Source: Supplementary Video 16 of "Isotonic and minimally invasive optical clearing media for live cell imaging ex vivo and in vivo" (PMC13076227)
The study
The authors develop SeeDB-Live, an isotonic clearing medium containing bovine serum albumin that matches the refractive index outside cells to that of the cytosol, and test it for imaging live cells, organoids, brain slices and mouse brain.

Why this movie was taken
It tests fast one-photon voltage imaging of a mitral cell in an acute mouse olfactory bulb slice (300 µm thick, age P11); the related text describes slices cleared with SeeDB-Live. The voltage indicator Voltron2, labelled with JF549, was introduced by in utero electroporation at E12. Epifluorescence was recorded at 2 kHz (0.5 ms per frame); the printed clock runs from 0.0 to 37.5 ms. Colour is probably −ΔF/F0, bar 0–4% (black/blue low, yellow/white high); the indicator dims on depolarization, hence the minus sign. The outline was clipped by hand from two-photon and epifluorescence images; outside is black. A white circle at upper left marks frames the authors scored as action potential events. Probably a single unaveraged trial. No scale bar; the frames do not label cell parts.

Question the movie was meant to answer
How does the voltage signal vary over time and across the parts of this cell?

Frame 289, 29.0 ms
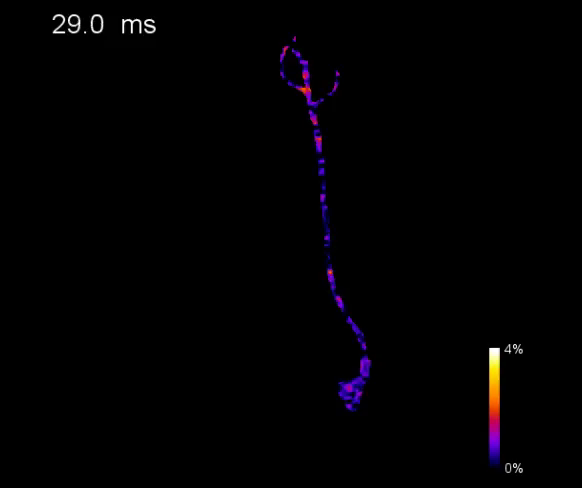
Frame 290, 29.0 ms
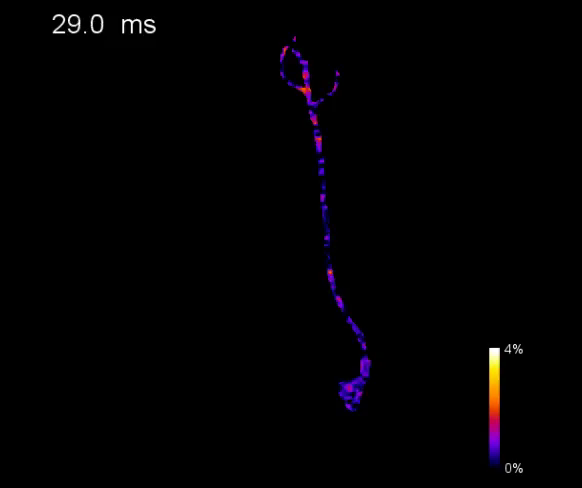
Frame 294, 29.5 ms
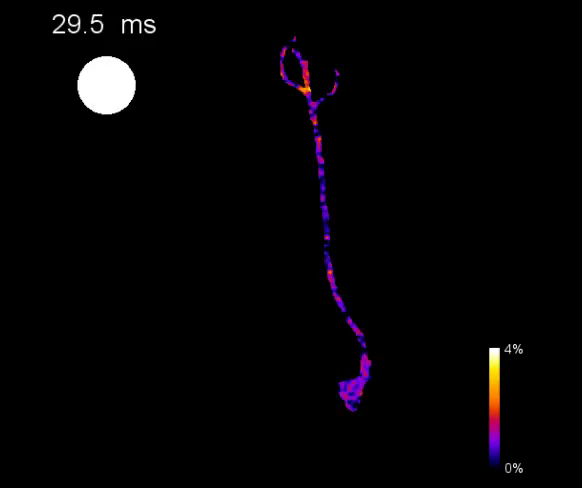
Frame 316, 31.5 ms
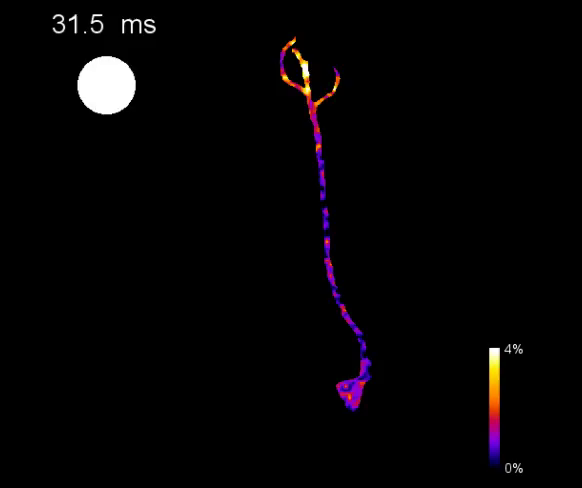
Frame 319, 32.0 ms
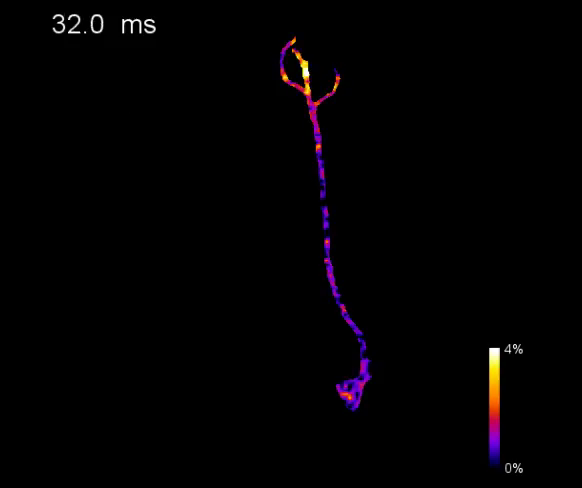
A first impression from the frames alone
The soma-to-tuft lag collapses on the third spike, and part of the tuft rises before the soma. Seen: the tuft's half-rise followed the soma's by about 1.2 and 1.0 ms in spikes 1 and 2, but by only about 0.3 ms in spike 3. The base of the looping branch rose at 28.5 ms, a sample before the clear somatic step at 29.0 ms, and the event mark came at 29.5 ms. Known: strong tuft input can shift mitral spike initiation from near the soma to the distal dendrite. Inference: initiation may have moved distally, or an EPSP may have preloaded the tuft so that a backpropagating spike charged it sooner. A fixed timing error between camera rows could not explain a lag that changes between spikes. One event in noisy single-trial data leaves chance and drift open.

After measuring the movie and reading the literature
Third spike reached the tuft unusually quickly
In one of three impulses in a single filmed olfactory nerve cell, the far end of the dendrite lit up about half a millisecond after the cell body instead of about one; the cell body still led at mid-rise and peak, and one noisy event cannot show why, or that the impulse started elsewhere.

What is missing comes first: raw traces, the authors' other single events, paired recording and receptor block are not available here, so the cause of the effect is untested. The count is one short-lag spike of three, in one cell.

A mitral cell usually starts its action potential near the soma, and the spike then travels up the primary dendrite to the tuft. The first reader noticed that on the third spike the tuft followed the soma much sooner, with part of the tuft rising first.

The shortened lag is in the pixels. The tuft followed the soma by 1.04, 1.09 and 0.45 ms. The change holds from 20 to 90% of the rise, by cross-correlation, at the peak and on the fall, and a spatial bootstrap separates the whole-tuft lags. With constant-lag simulations, a value this low among three spikes appears in 1% of runs with independent noise. That case already has as much baseline scatter as the display shows, or more, which speaks against pure noise. Added shared noise raises it to 12% or more, and clipping of negative values hides the true noise.

The early rise of the loop base is not secure: it was 1.8 SD above its baseline and non-spike samples often reach that level. The whole tuft did leave its quiet baseline at 28.5 ms, one sample before the soma's clear step, the opposite order to spike 2. That favours a tuft lead, but a larger bump at 2.5-3 ms carried no event mark, and five-frame smoothing mixes neighbouring samples.

A tuft start is therefore not shown. The tuft average still lags at rise, peak and fall, and latency grows toward the tuft on all three spikes, although four of twelve sections lead the soma on spike 3. Synaptic preloading fits poorly: peak and fall shifted too, the tuft was brighter before spike 1, and a figure spike riding on a tuft ramp has a long lag.

I read spike 3 as a backpropagating spike with a short measured latency, from real jitter or noise; a distal or mixed start stays at about 10%.

The paper reports an average delay of about 1.5 ms at the tip and a 65-event map, with no per-spike comparison that I found. Three other plotted spikes have half-rise lags of 0.8-1.3 ms by eye, so none of three repeats it. Tuft initiation is already known, as stated in PMC5329072. The authors' 65 events would show whether lags have a short tail.

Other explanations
1. Initiation moved toward the tuft, or was mixed (about 10%). For: by first departure beyond 3 SD, the tuft average leads on spike 3 (28.5 against 29.0 ms) and the soma leads on spike 2 (16.0 against 16.5), so 1 of 2 spikes tested; spike 1 was not tested because of the preceding tuft bump. Lower and upper dendrite lead the soma slightly on spike 3 (-0.15, -0.11 ms; middle +0.09), a check. Against: soma leads at half-rise, peak and fall; the latency gradient keeps its sign; single sections are unreliable (-2.3 to +2.3 ms across spikes), and 22%, 0% and 7% of loop-base-sized tuft patches have lag at or below zero on spikes 1, 2, 3.

2. A tuft EPSP preloaded an ordinary backpropagating spike (about 8%). For: the small tuft rise at 28.5 ms. Against: preloading alone should mainly advance the early rise, but peak and fall lags shortened too; the tuft was brighter 1-2.5 ms before spike 1 (0.45-0.65%), which kept a 1.04 ms lag, than before spike 3 (0.26-0.31%); in Extended Data Fig. 9b one spike on a tuft and dendrite ramp has a lag of about 1.1-1.3 ms (by eye). Not tested by drug or recording.

3. The soma was late or slow, rather than the tuft early (inside the main explanation). Half-rise intervals: soma 12.47 and 13.02 ms, tuft 12.51 and 12.38. Not separable from noise.

4. Display or camera artefact (about 2%). Repeated frames were reduced to samples; a fixed row-timing error cannot change between spikes; region averages are far below the 4% ceiling.

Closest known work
Nearest opened: PMC5329072 (relevant passages). It states that mitral action potentials can be initiated in the apical tuft and then travel to the soma, citing Chen 1997 and Djurisic 2004 among others. Same: cell type and proposed mechanism. Differs: its own data are sodium imaging of somatically evoked spikes, with no soma-to-tuft lag. Left as new: only a single spontaneous spike with a halved lag, cause untested.
PMC13076227 (source, opened): same cell, average lag 1-1.5 ms; no per-spike comparison.
PMC6729725 and PMC14588: ids recalled from memory for Djurisic 2004 and Margrie 2001; not in the open collection, not read.
PMC9672184 (opening of abstract only): backpropagation velocity is not uniform within a dendrite; about place, not change between spikes.
In searches I found no open paper on spike-to-spike change of this lag in mitral cells; the search reads titles and abstracts only.

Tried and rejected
Loop-base lead as evidence of distal start: rejected, within non-spike fluctuation. EPSP preload alone: disfavoured by peak and fall lags, by tuft level before spike 1 and by Extended Data Fig. 9b. Position-resolved latency as a reversal test: positive slope on 3 of 3 spikes, but single sections are too noisy to time. Extended Data Fig. 9b as a plot of these spikes: rejected on intervals. Video 17 as a repeat: not usable. My earlier description of 0.10% shared noise as modest is withdrawn: it gives more baseline scatter than the displayed data. A simulation tuned separately to soma and tuft noise was not run.

